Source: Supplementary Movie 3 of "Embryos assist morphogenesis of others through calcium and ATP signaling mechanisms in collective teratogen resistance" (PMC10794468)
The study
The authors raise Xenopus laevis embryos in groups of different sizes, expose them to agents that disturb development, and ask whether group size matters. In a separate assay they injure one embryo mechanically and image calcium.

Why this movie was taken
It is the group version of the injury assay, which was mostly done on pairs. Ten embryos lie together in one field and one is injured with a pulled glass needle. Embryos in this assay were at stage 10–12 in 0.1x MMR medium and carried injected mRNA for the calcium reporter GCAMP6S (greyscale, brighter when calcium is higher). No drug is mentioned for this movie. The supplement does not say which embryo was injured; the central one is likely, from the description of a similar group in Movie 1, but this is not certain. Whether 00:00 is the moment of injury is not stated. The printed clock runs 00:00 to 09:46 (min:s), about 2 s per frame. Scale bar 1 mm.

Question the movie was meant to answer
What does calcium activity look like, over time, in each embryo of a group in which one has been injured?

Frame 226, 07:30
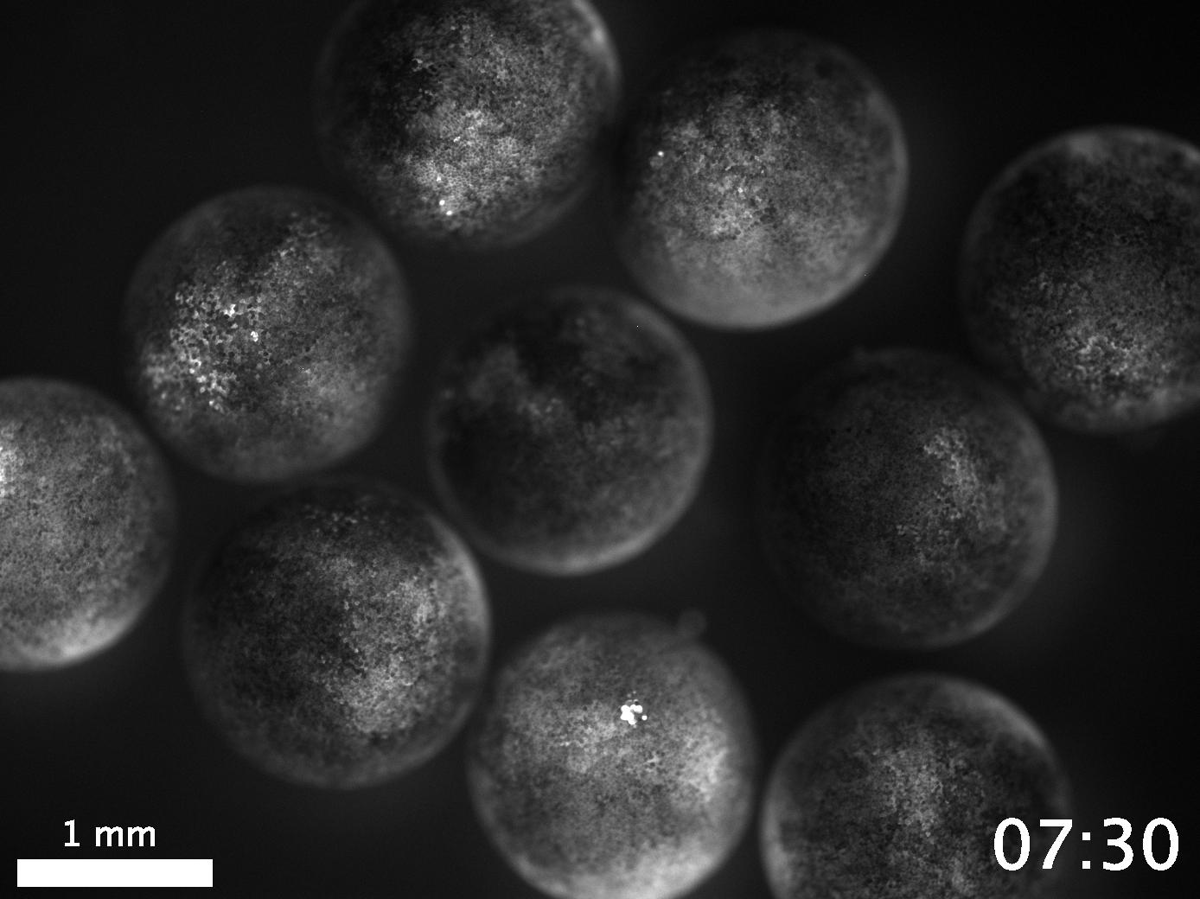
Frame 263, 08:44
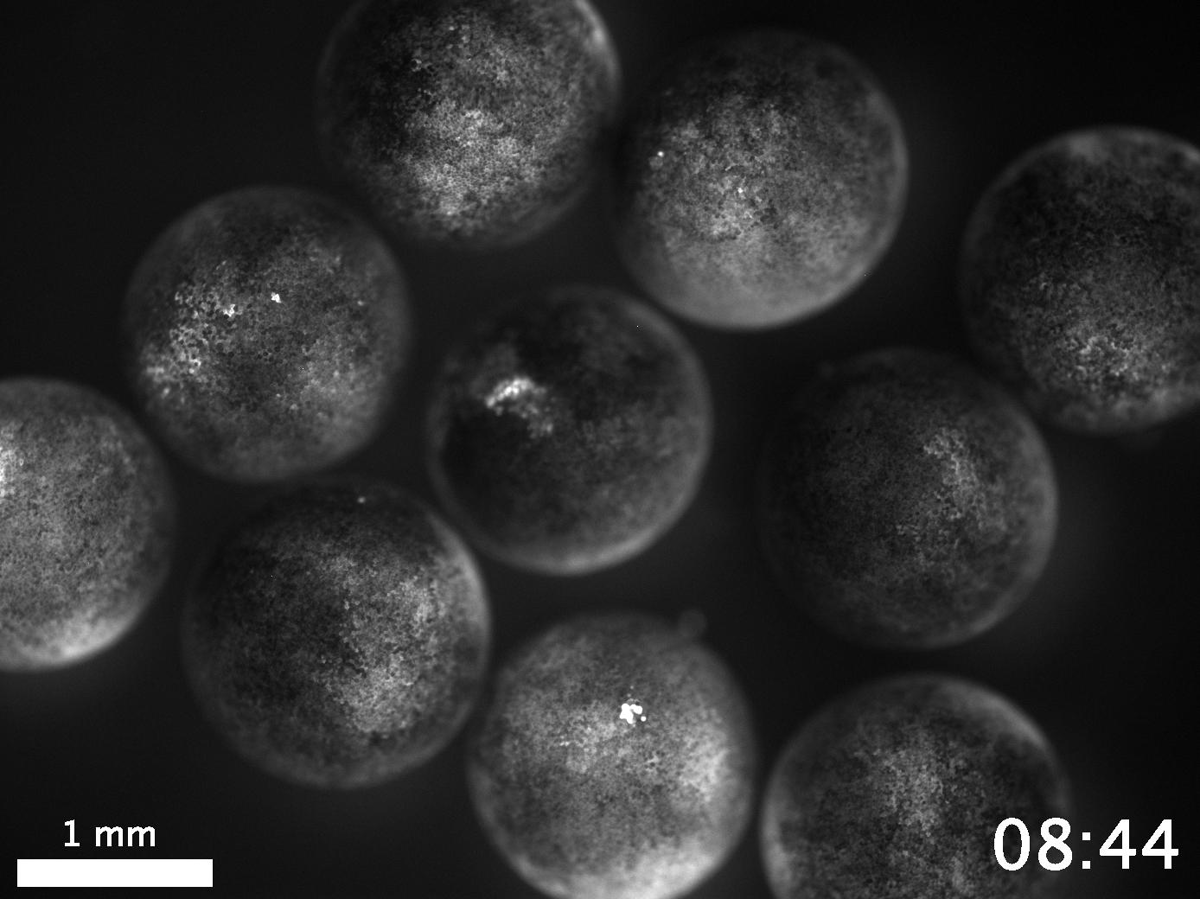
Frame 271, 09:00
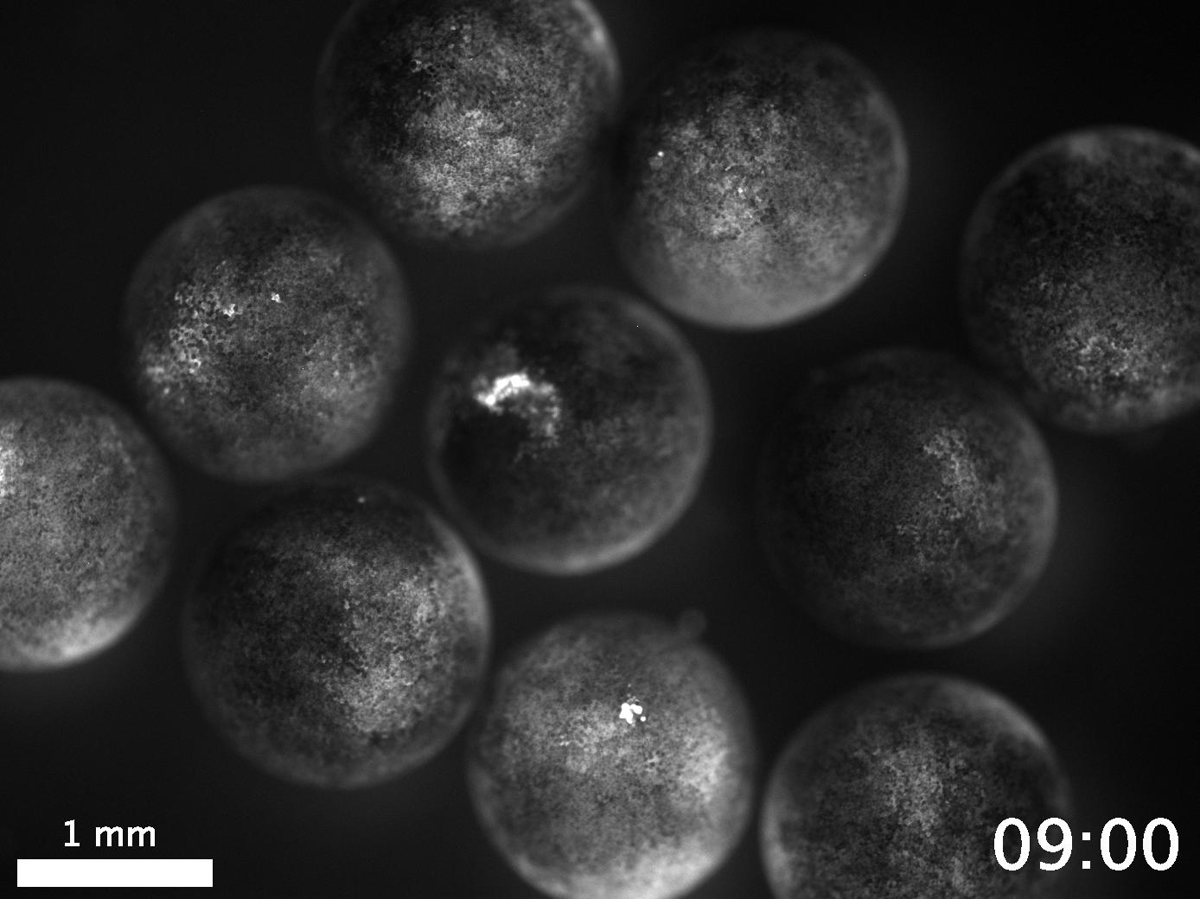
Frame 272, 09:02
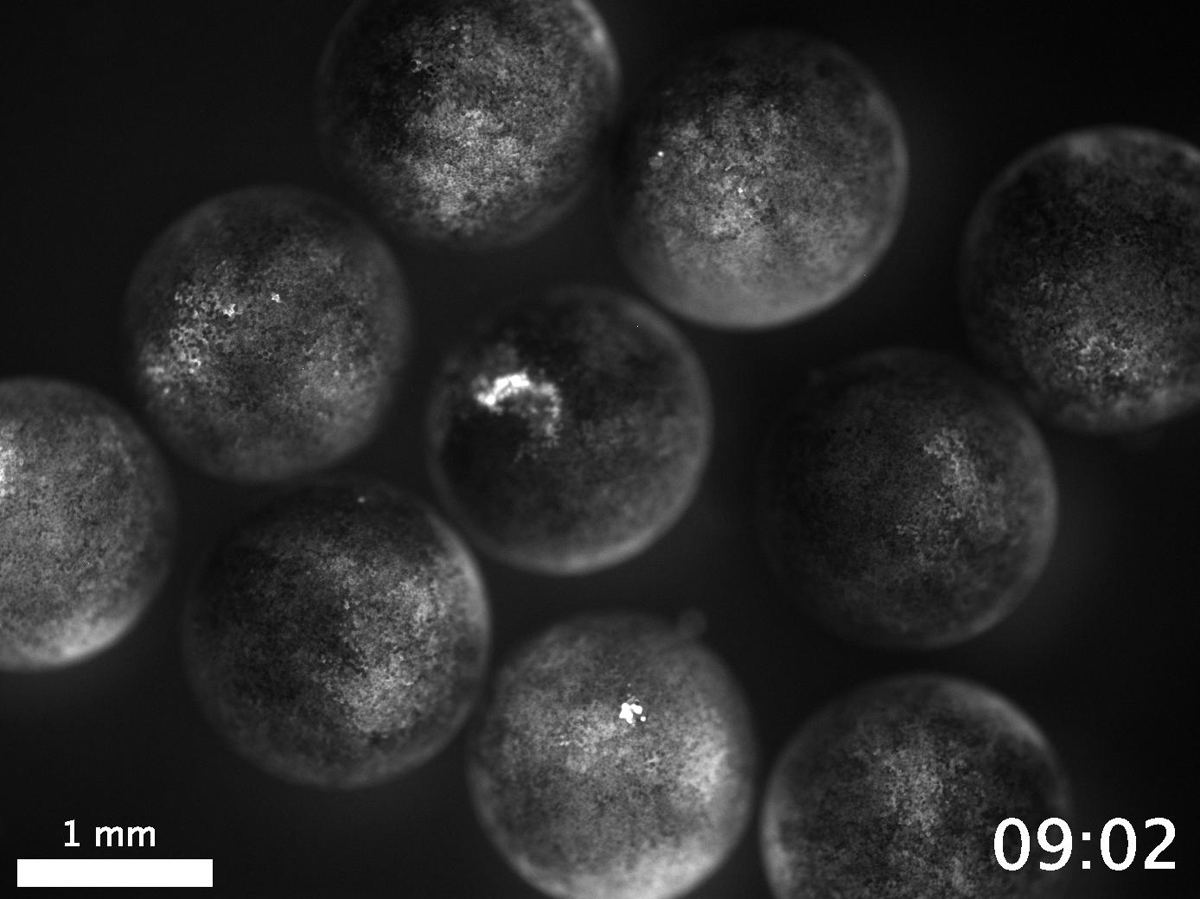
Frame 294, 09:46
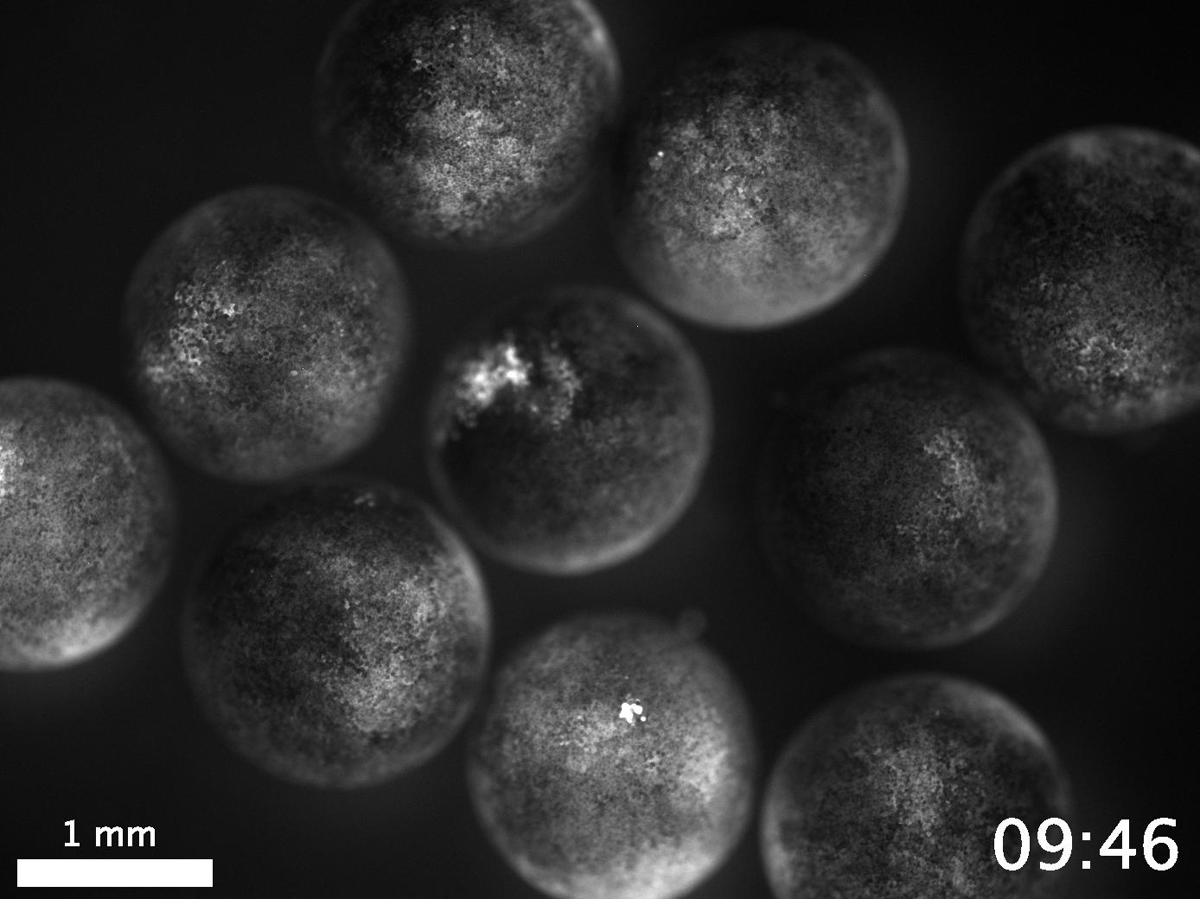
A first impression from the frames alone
The last release forms an arc curving around the dark territory, as if a ring wave emerged from a hidden centre. Seen: the cells that reactivate from about 08:30 lie along the upper edge of the dark area. The arc is concave toward that area, moves outward from it, and recovers on its inner edge. The band at 00:00 lies along the same edge. Inference: the visible arc may be only the part of an expanding ring that crosses reporter-bearing tissue, with the origin, possibly the wound, inside cells that hold little GCAMP6S or are heavily pigmented. This could explain why no persistent wound spot is seen in this embryo.

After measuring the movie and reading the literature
Late calcium wave starts at a visible spot
About eight and a half minutes into the movie, the central (probably injured) frog embryo fires a second calcium wave that looks like an arc around a dark area, but it spreads from a few visible cells at the edge of that area, in tissue already lit at the start, rather than from a hidden centre inside the area.

What cannot be tested comes first. This movie has no pre-injury control, does not show which embryo was injured, and has no marker for reporter content. The cause of the late event therefore stays open, and there is only one such event in one embryo.

The central embryo lights up at the start, fades over about six minutes and then fires again. The first reader saw the last release as an arc round a dark area and proposed a ring wave from a hidden centre, perhaps the wound. The arc is real: from about 08:26 a bright cap grows along the upper edge of the dark area, moves away from it at about 3.5 um/s and recovers first on its inner side. Embryo movement is half a pixel or less.

The hidden centre is not supported. The event begins as one visible spot at frame 254, joined by two more within six seconds. Circles fitted to the front keep their centre near those spots. Fitting a point source to the onset times put the centre there in 6 of 6 versions, and the same fit recovered 2 of 2 simulated hidden centres. None of 29 responding dim boxes precedes the spots. Against this, 61 of 90 dim boxes stay silent, including most directly below the focus, so the dark tissue itself says little. A trigger beneath the focus is not excluded.

Tracking the tissue back through the embryo's roll puts the late focus on the lower-left part of the band lit at 00:00. The reader was right that both events share a place; that place is visible. A small bright patst near the focus stays out of the late wave. It may be the wound or spent cells, which is inference.

Movie 1 makes the late wave look ordinary. There the wound is plain, and 6 of 6 detected later ignitions begin within about 160 um of its centre, on different sides. They recur faster than the single event here. Movie 2 is the same embryo. One neighbour in Movie 3 also re-fires from its own bright spot.

The passages read do not discuss later waves, Fig. 8 does not plot the group movie, but Supplementary Fig. 7 shows a clear second peak in one of five control injured embryos. The nearest known work is on excitable, refractory wound waves in Xenopus gastrulae (PMC10918254); repeated waves from damage are known in butterfly wing (PMC11856899).

I conclude that this is a secondary wave from a visible focus, cut to an arc by poorly responding or dim tissue. Low interest.

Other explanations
1. Centre hidden inside the dark territory (first reader), about 4%. For: arc concave toward it; 61 of 90 dim boxes silent, so a signal there could go unseen. Against: circle and timing fits place the centre on the visible spots, and the fit would have recovered a hidden centre. A trigger under the focus, out of plane, or a silent chemical signal reaching it is not excluded (about 8%).

2. Spontaneous flash unrelated to injury, about 15-20%. For: the paper reports low-level spontaneous flashes before injury; the movie has no pre-injury control, so this test cannot be run. Against: large spreading wave in the 00:00 tissue, and 6 later ignitions by the wound in Movie 1.

3. Artefact of roll, focus or display, under 2%: shift 0.5 px or less, rise of 100 counts or more.

4. Dark territory pigmented, poor in reporter, or unresponsive: cannot be decided without a calcium-insensitive marker.

5. Diffusing-ligand front: not decidable. Exponents 0.37-0.84; a line with offset fits slightly better than root time (rms 2.6 against 3.2 px), with one more free parameter.

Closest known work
Nearest: PMC10918254 (opened, passages): wounded Xenopus gastrulae give undamped, excitable multicellular calcium waves with a refractory period of minutes, shown by rewounding. Left as new: later waves without a described second wound, starting off-centre in tissue already active in the first wave.

PMC10794468 (source, opened): second peaks in some injured-embryo traces and, in Movie 1, repeated waves beside the wound; not analysed in space in the passages read.

PMC11856899 (opened, passages): repeated calcium waves and 5-7 min oscillations spreading from the damage site in butterfly pupal wing. Same phenomenon in another animal; reported as spreading from the centre or edge of the damage.

PMC6409003 (opened, passages): oscillations of single cells during the wound wave in cultured corneal endothelium, linked to ATP; not new wavefronts.

PMC3963930 (abstract in search only): ring-shaped finite-range calcium waves in keratinocytes after mechanical stimulation.

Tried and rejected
Tests that cannot be run: pre-injury control for this embryo, reporter-content marker, brightfield view of the wound. Hidden centre: rejected by circle and timing fits. My earlier argument that a wave from below must cross responsive dim tissue first is weakened: most dim boxes directly below the focus are silent. In a check the box just under the focus rose only 0.08 and then fell to about -0.23; unexplained. Root-time law: not distinguishable. Global brightness drifts by a few percent and was divided out. The first ignition detector for Movie 1 found nothing, not even the wave visible at frame 104, so its negative does not count; the revised one found six, of which the one at frame 160 grew little. A check returned no output (redone as). Wrong coordinates in a check for the neighbour spot, corrected in a check.

